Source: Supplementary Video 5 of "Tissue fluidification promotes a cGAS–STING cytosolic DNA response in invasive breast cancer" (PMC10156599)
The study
The authors use dense sheets of human mammary epithelial cells, in which movement is normally arrested, and switch on the endocytic protein RAB5A with doxycycline, which earlier work showed restarts collective cell motion. They ask what this change of tissue state does to the cells and their nuclei.

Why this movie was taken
It shows the automated segmentation and tracking of single nuclei in MCF10A monolayers. Nuclei carry mCherry-H2B (a chromatin label, shown in grey), filmed by fluorescence time-lapse. Top: nine randomly picked nuclei per condition, each in its own small box, control (CTR) left and RAB5A-expressing right; green lines are the computed nuclear contours. Bottom: one magnified nucleus per condition, CTR left and RAB5A right, contour in red, with neighbouring nuclei visible. Pictures were taken every 10 min over a 24 h period; no clock is printed, and it is unclear whether the clip covers the whole period. Scale bar 4 µm (bottom right).

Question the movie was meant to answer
How do the outline and projected area of individual nuclei behave over time in control and RAB5A-expressing monolayers?

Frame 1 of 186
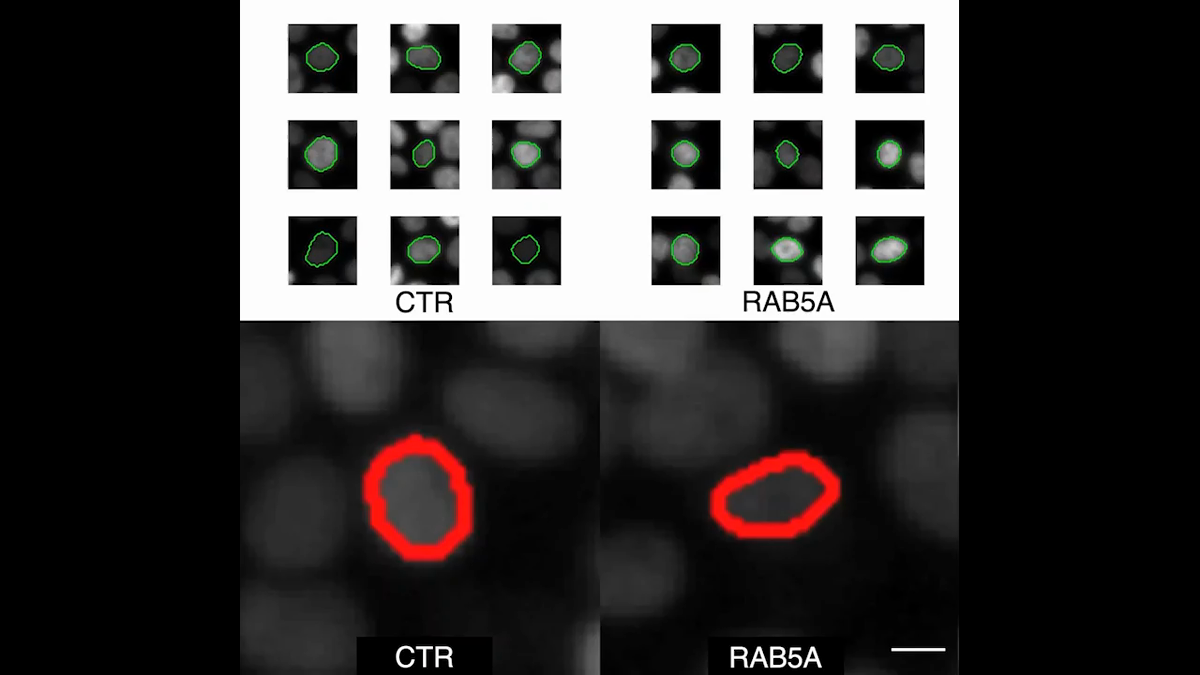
The cells here are mammary epithelial cells packed into a continuous sheet, where adhesion to neighbours and crowding normally hold each one in place. Inside each cell, the nucleus takes its shape from a balance: the lamina and chromatin resist deformation, while actomyosin, microtubules, osmotic pressure and neighbouring cells push or pull on it. RAB5A drives early endosome formation and fusion. Earlier work showed that raising it increases EGF-receptor internalization and ERK signalling, alters traffic of integrins and cadherins (PMC12442610) and restarts collective flow. The experiment asks whether that reawakened tissue also loads the nucleus, which should show as fluctuating outline and projected area.

At this point the nuclei in both sheets look like interphase nuclei, with compact round-to-oval outlines, fairly even mCherry-H2B and no condensed mitotic chromosomes among the tracked ones. Brightness varies widely, probably mostly because cells express different amounts of the label; a darker centre in one bright RAB5A nucleus is likely a nucleolus. The magnified control nucleus is a plump oval of about 7 by 8 µm (roughly 43 µm²), whereas its RAB5A counterpart is smaller (about 33 µm²), more elongated and angular. Most RAB5A nuclei in the small boxes are as round as controls, so that contrast may be ordinary cell-to-cell variation. One frame cannot reveal motion, and small contour steps reflect pixel size.

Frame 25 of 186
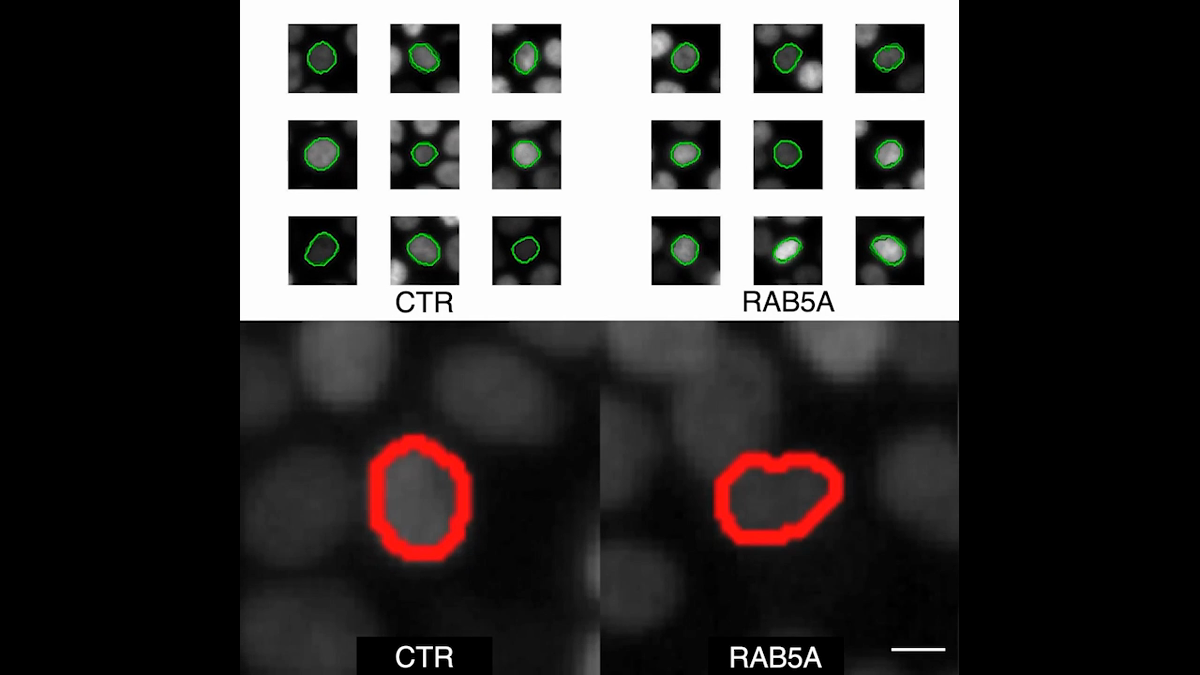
The RAB5A nucleus appears to yield to changing local forces: over about 30 min its elongated outline tilts by roughly 10° and flattens along the side facing a neighbouring nucleus. The neighbour narrows and extends toward it at the same time, so the two cells are probably shifting against each other. The bean shape that follows is less secure. Its blunter end and shallow notch arrive in a single 10 min step, with area jumping from about 34 to 40 µm² just where the neighbour's tip now overlaps, so the contour has probably taken in some of the neighbour's signal. Pressing, a cytoskeletal pull or lamina folding may add to it.

The magnified control nucleus keeps its plump oval shape and its area (42 to 44 µm²), although nearby nuclei shift and round up. Control tissue is not frozen, however: one small-box nucleus tilts from sideways toward upright, and another loses about a fifth of its projected area in one step while its mCherry-H2B brightens by about 40%. One strongly labelled RAB5A nucleus likewise becomes slimmer and brighter and loses its dark centre. Because area falls as signal rises in both, chromatin packing or thickening is more likely than new label; mitotic entry is not established. No difference between conditions is clear yet.

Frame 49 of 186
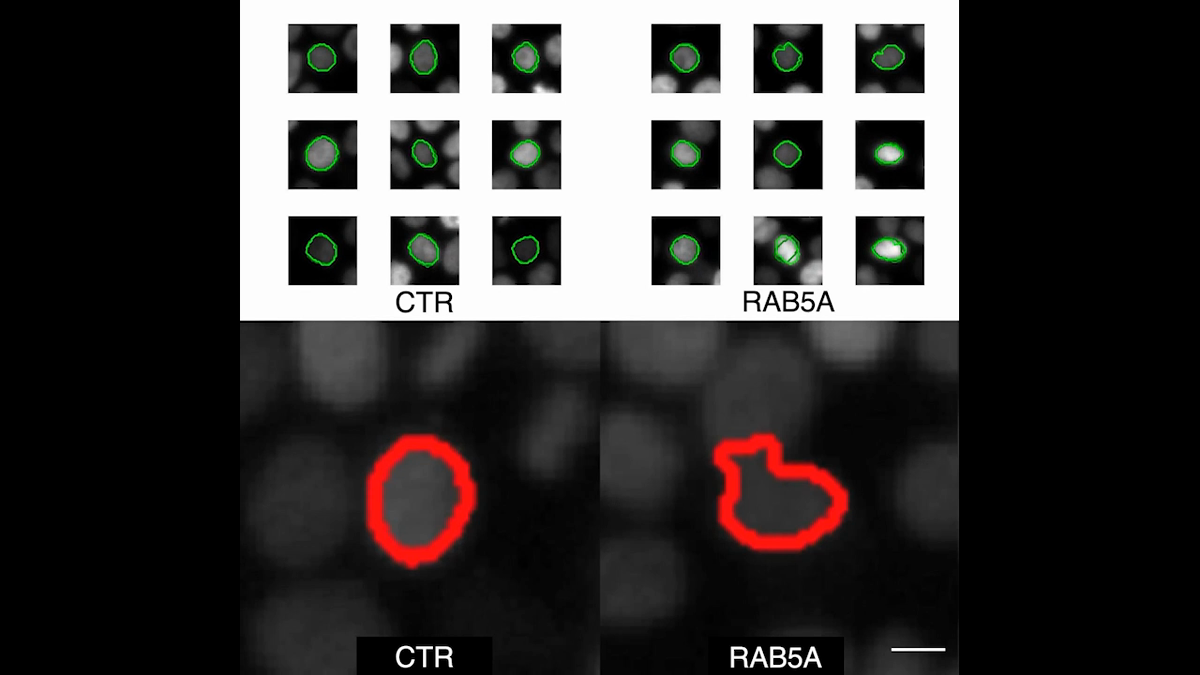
The control sheet is still cycling: beside the magnified nucleus, a neighbour condenses its chromatin into a metaphase plate, and 10 min later it has split into two parallel masses about 8 µm apart that keep separating. The tracked control nucleus stays in interphase with a smooth oval and nearly constant area, but its long axis swings by about 30° across this division, so the nearby mitosis may turn it without much changing its shape.

The RAB5A nucleus gains a projection toward its neighbour that changes from spike to flat corner to stepped lobe, while that neighbour widens and rounds. The projection sits where two dim nuclei overlap, so the contour is probably capturing part of the neighbour, and the enlarged area here (about 43 to 45 µm²) is unreliable. Real shifting contact between the cells remains likely.

Two other RAB5A nuclei acquire notches, while control outlines stay smooth. Two more become about 20% smaller and some 25 to 30% brighter, suggesting chromatin compaction or thickening. A small-box control also shrinks and brightens by a similar amount, then returns, so this is not special to RAB5A. The earlier bright RAB5A nucleus dims a little and rounds again without dividing, which argues against mitotic entry.

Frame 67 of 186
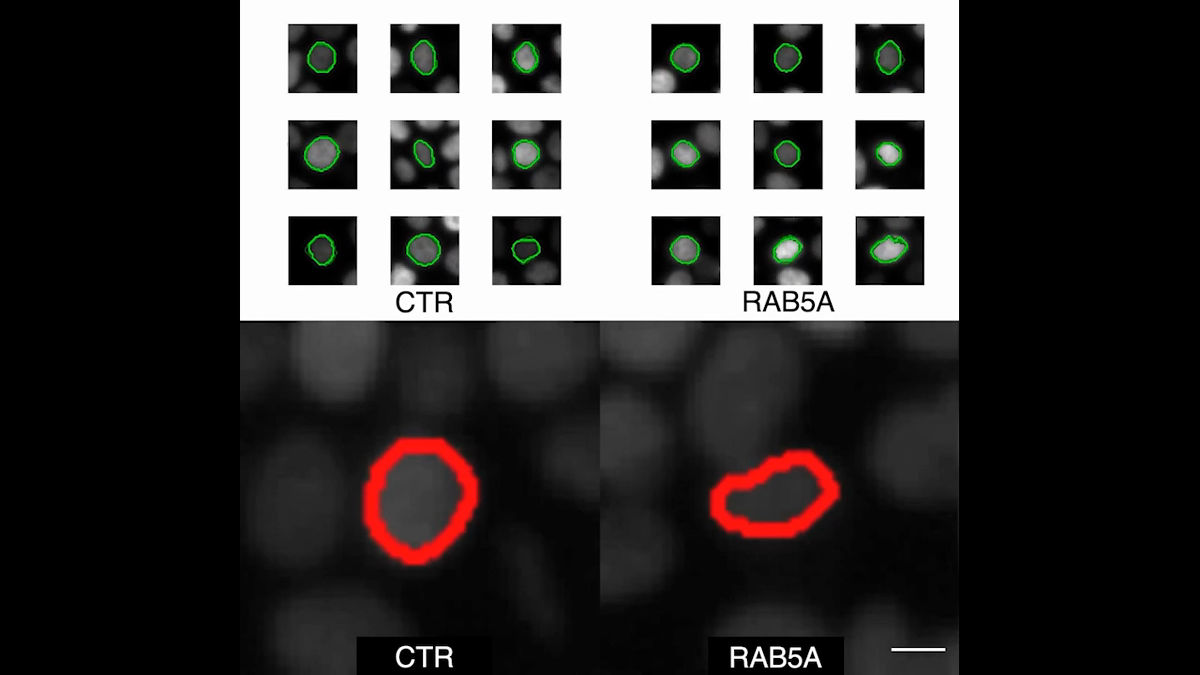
The control division completes its exit from mitosis: the two separated chromatin masses beside the magnified nucleus swell, round up and dim, as expected when chromosomes decondense and daughter nuclei re-expand. On its other side, a very faint nucleus gives way to a narrow bar that persists for two pictures, probably a weakly labelled cell reaching metaphase. The tracked control nucleus only broadens slightly.

The magnified RAB5A nucleus ends as a slim, tilted bean. Its lobe first shrinks, then the outline abruptly loses the corner facing the neighbour, and its area drops by a quarter to about 32 µm², close to where it began. This probably reflects the contour releasing overlapping signal rather than real shrinkage. The concave side persists, however, and faces the end of the neighbour, which has elongated again, so real indentation under shifting contact is plausible once more.

The two notched RAB5A nuclei smooth out, and one changes from a sideways to an upright oval, by turning or by reshaping through a rounder stage. Of the two that had brightened and shrunk, one dims and enlarges again while the other stays small and bright; neither divides. Controls also vary: one rounds and enlarges, while a dim one flattens on the side where a neighbour shows a bar of condensed chromatin, suggesting a mitotic cell can press on it, although its weak signal makes that edge uncertain.

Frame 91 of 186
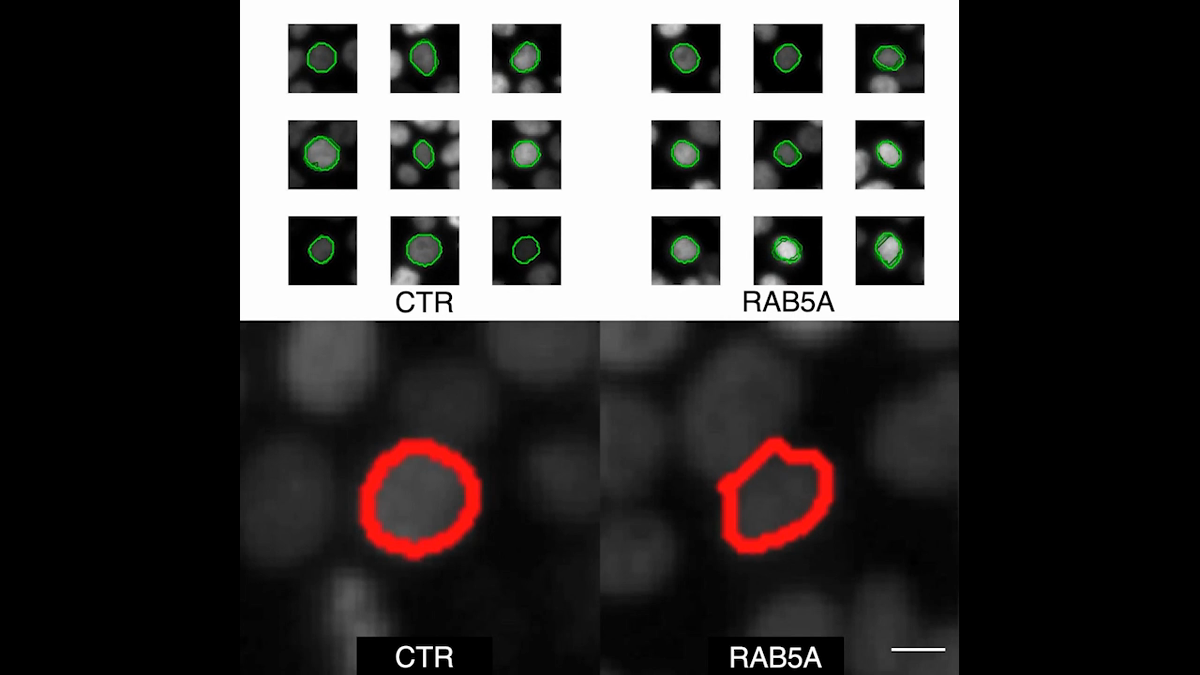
The RAB5A tissue keeps turning its nuclei. One small-box nucleus swings steadily from upright through tilted to sideways, about 100° in 40 min, continuing in the same sense as its apparent earlier turn, while a bright one goes from sideways through compact to upright. Two others lean or lengthen. A sustained turn suits a nucleus rotated by cytoskeletal or neighbour forces, although a tilt in depth or reshaping could look similar between pictures.

The magnified RAB5A nucleus gradually tilts further, but its area jumps from about 33 to 40 µm², collapses to a thin curved strip of 27 and jumps back to 40. Each gain lies toward the overlapping neighbour, so this is probably mostly the contour switching edges, and real deformation remains unproven.

The magnified control nucleus rounds slowly to almost a circle while its area stays near 46 µm², so it reshapes rather than grows. Beside it, the faint cell's bar splits into two separated masses that soon fade to dim nuclei, a second division. Below it, a neighbour's mCherry-H2B turns patchy, then concentrates into a bright bar, probably another cell condensing chromosomes for mitosis. The flattened small-box control becomes round again, and another dim control shrinks while its signal rises, so controls fluctuate too.

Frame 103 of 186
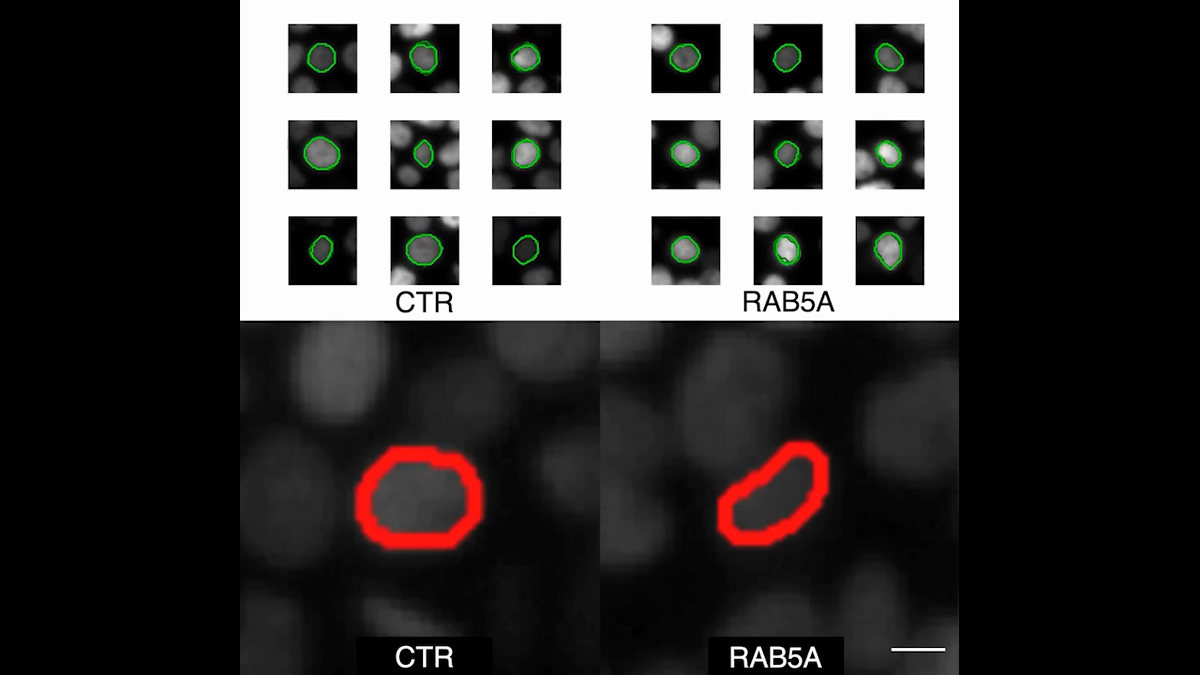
The control sheet completes another division, and this time the tracked nucleus seems to respond. The neighbour's chromatin bar has given way to two parallel masses about 11 µm apart, as in late anaphase or telophase; both then dim, and the nearer one tilts into a slanting bar. Over the same interval, the magnified control nucleus changes from nearly circular to a broader oval, flattened on the side facing that daughter, with its area unchanged near 45 µm². The elongating, splitting cell probably pushes on its surroundings, although the nucleus's long axis was already turning while that neighbour was in metaphase, so an unrelated cytoskeletal change could do the same.

The magnified RAB5A nucleus returns to a slim strip, then a slightly wider bean. Its outer edge hardly moves while the neighbour-facing edge jumps, which strengthens the segmentation explanation for its area swings.

Among the small-box RAB5A nuclei, one turns from sideways to oblique, and another gathers bright signal at one end, perhaps through local thickening. Controls also round up or narrow, so shape fluctuation is not unique to RAB5A.

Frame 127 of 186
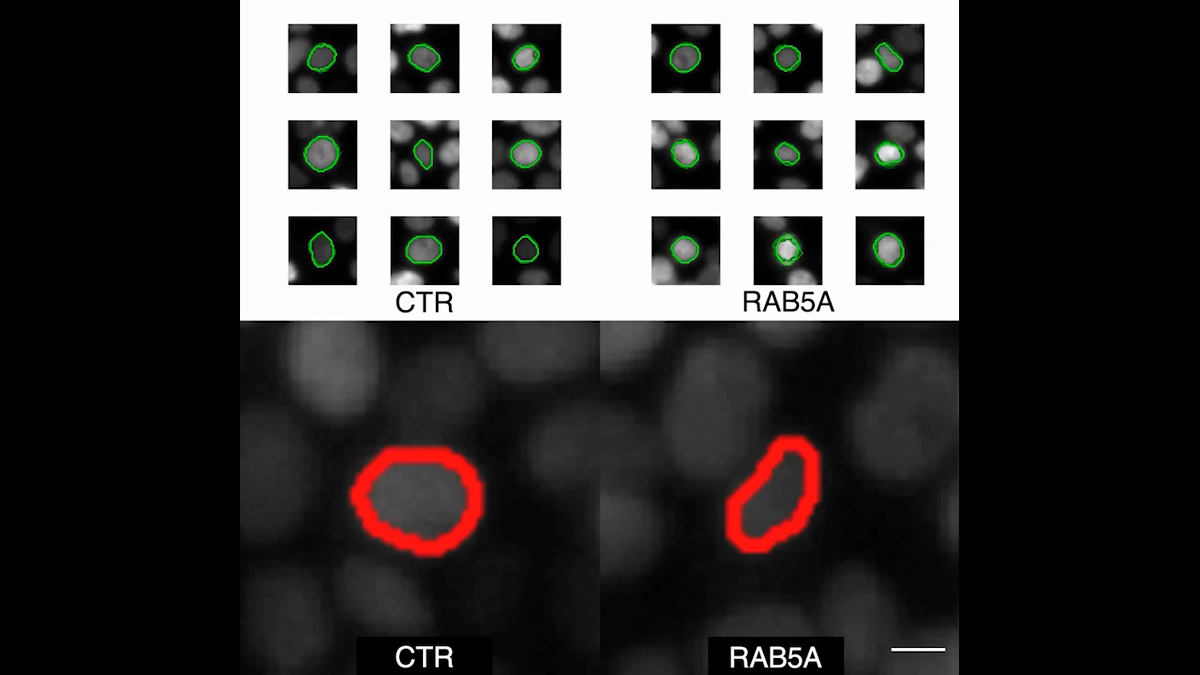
The RAB5A tissue now gives its clearest case of a nucleus yielding to moving surroundings. One small-box nucleus goes from a smooth oval to a slim, slightly waisted rod, its length-to-width ratio rising from about 1.3 to 1.8 and its area falling by about 14%. The dimmer nucleus that lay below it withdraws, and a different, brighter nucleus arrives at its flank and slides along it. The newcomer's cell is probably squeezing it as the cells rearrange, although cytoskeletal tension along its length could contribute. The magnified RAB5A nucleus swings steeper by about 17°; its concave side first straightens, then indents again opposite the neighbour's rounded end. Both edges now turn together at a steady area of about 30 to 32 µm², so this reorientation is more convincing than the earlier swings.

In the control sheet, the daughter nucleus widens from a slanting bar into an oval, as expected when chromatin decondenses after mitosis. The tracked nucleus becomes slanted on the side facing it and bulges beside that slope, which strengthens the idea of local pushing. Other controls tilt or become angular, so deformation is not exclusive to RAB5A.

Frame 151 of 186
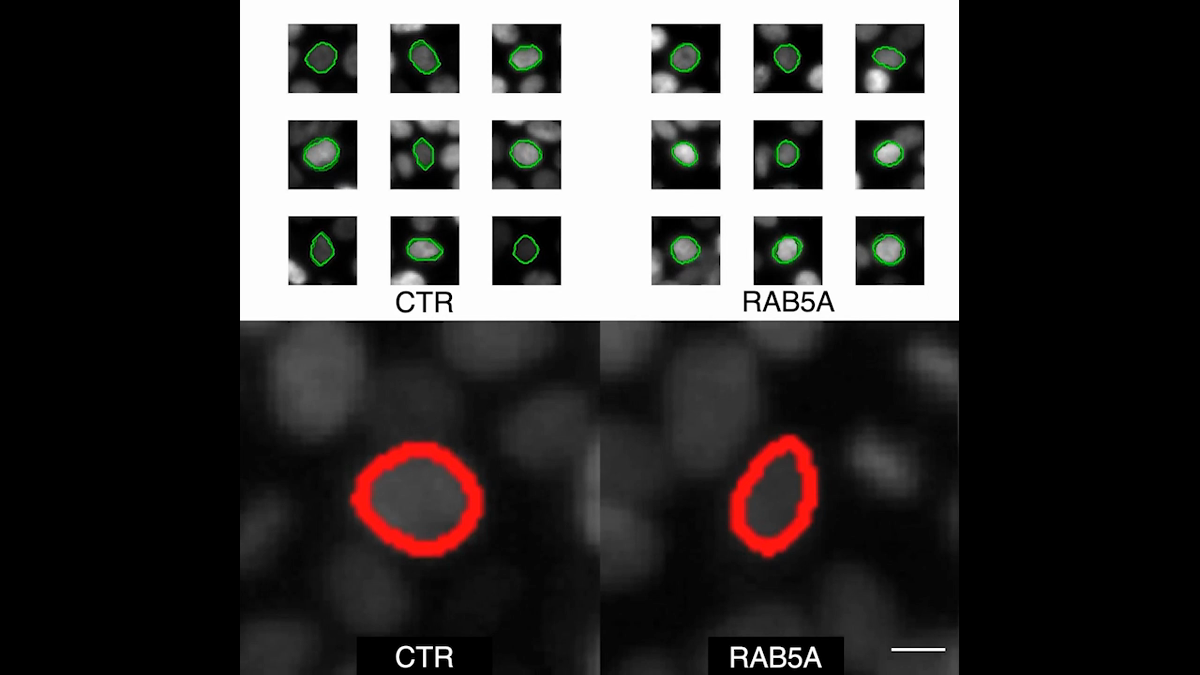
Both sheets divide in this interval. Beside the magnified RAB5A nucleus, an interphase neighbour narrows, condenses its chromatin into a bright irregular mass, forms a plate, and then splits into two masses about 8 µm apart, consistent with anaphase or telophase. Beside the magnified control, the neighbour on the side away from the young daughter's lower edge also slims and becomes patchy; a compact slanting mass then takes its place and dims, probably one half of another division.

The magnified RAB5A nucleus loses its concave side and becomes a smooth, steeper oval, while the neighbour opposite that hollow turns upright and leaves a dark gap. Released indentation is plausible, but the hollow fills before the gap opens, so cytoskeletal relaxation or contour switching could contribute. The smoothing precedes visible condensation, so the division is unlikely to have started it.

The squeezed small-box rod swings toward sideways and widens slightly as its bright neighbour slides beneath it, but it remains elongated, so recovery is only partial. Another RAB5A nucleus turns upright.

Controls change as much: one small-box control flattens from a broad oval to a slim one, losing a fifth of its area as its signal rises by about a third. The magnified control rounds up, then becomes pointed at the end facing the dividing neighbour. Frequent reorientation looks less specific to RAB5A here.

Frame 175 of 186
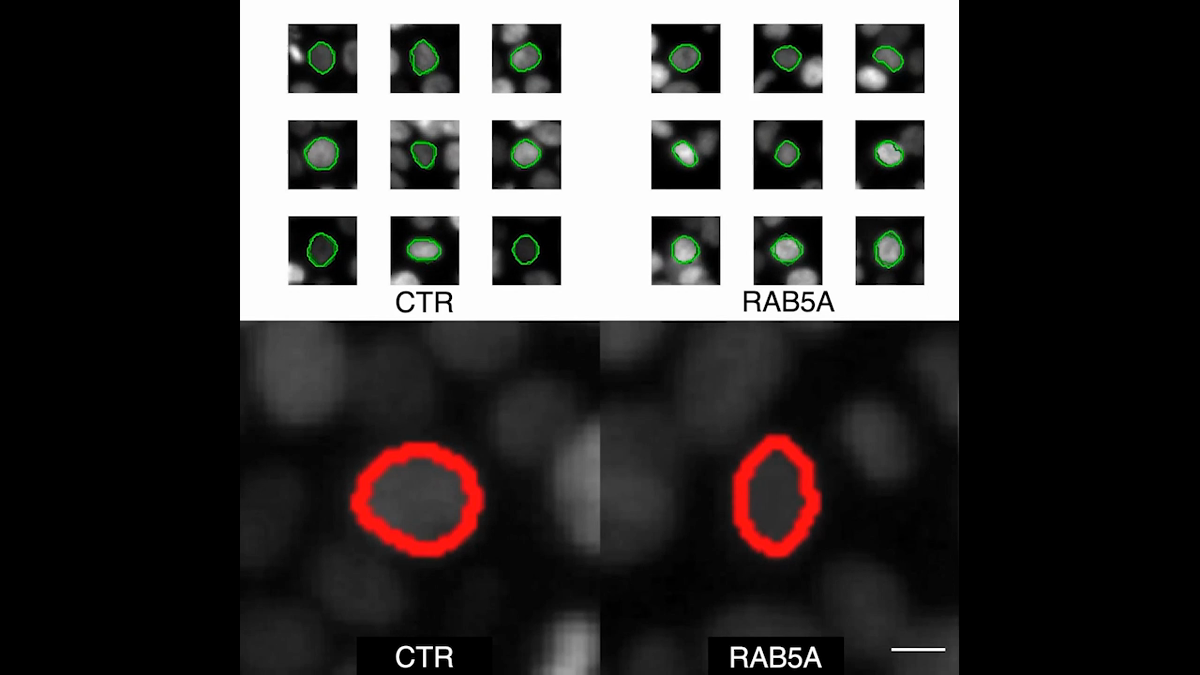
The RAB5A division completes its exit from mitosis: beside the magnified nucleus, the nearer chromatin mass dims, spreads and swings from slanting through nearly sideways to steep, then swells into an oval, as expected for decondensing chromosomes in a re-forming nucleus. Meanwhile the tracked nucleus straightens along the side facing this daughter, then rounds out there and becomes more upright. The spreading daughter cell may have pressed on it, but a gap remains between the nuclei and cell borders are unlabelled, so cytoskeletal tension or contour error could contribute.

The small-box RAB5A nucleus that was squeezed earlier stays elongated and now curves into a bean, its hollow facing the bright neighbour as that nucleus moves to its flank. A hollow that follows the same neighbour strengthens the case for indentation, though without a full recovery in between. Bright compact bars, probably chromatin of dividing cells, also appear beside two other RAB5A nuclei and one control; one of those RAB5A nuclei becomes slimmer as the bar beside it spreads.

The magnified control nucleus barely changes although bright neighbours move closer. Other controls do reshape: a slim one turns triangular, and a diamond-shaped one fills out to an oval, gaining about a third in area while its signal falls by a similar fraction. The difference between conditions remains unsettled by eye.

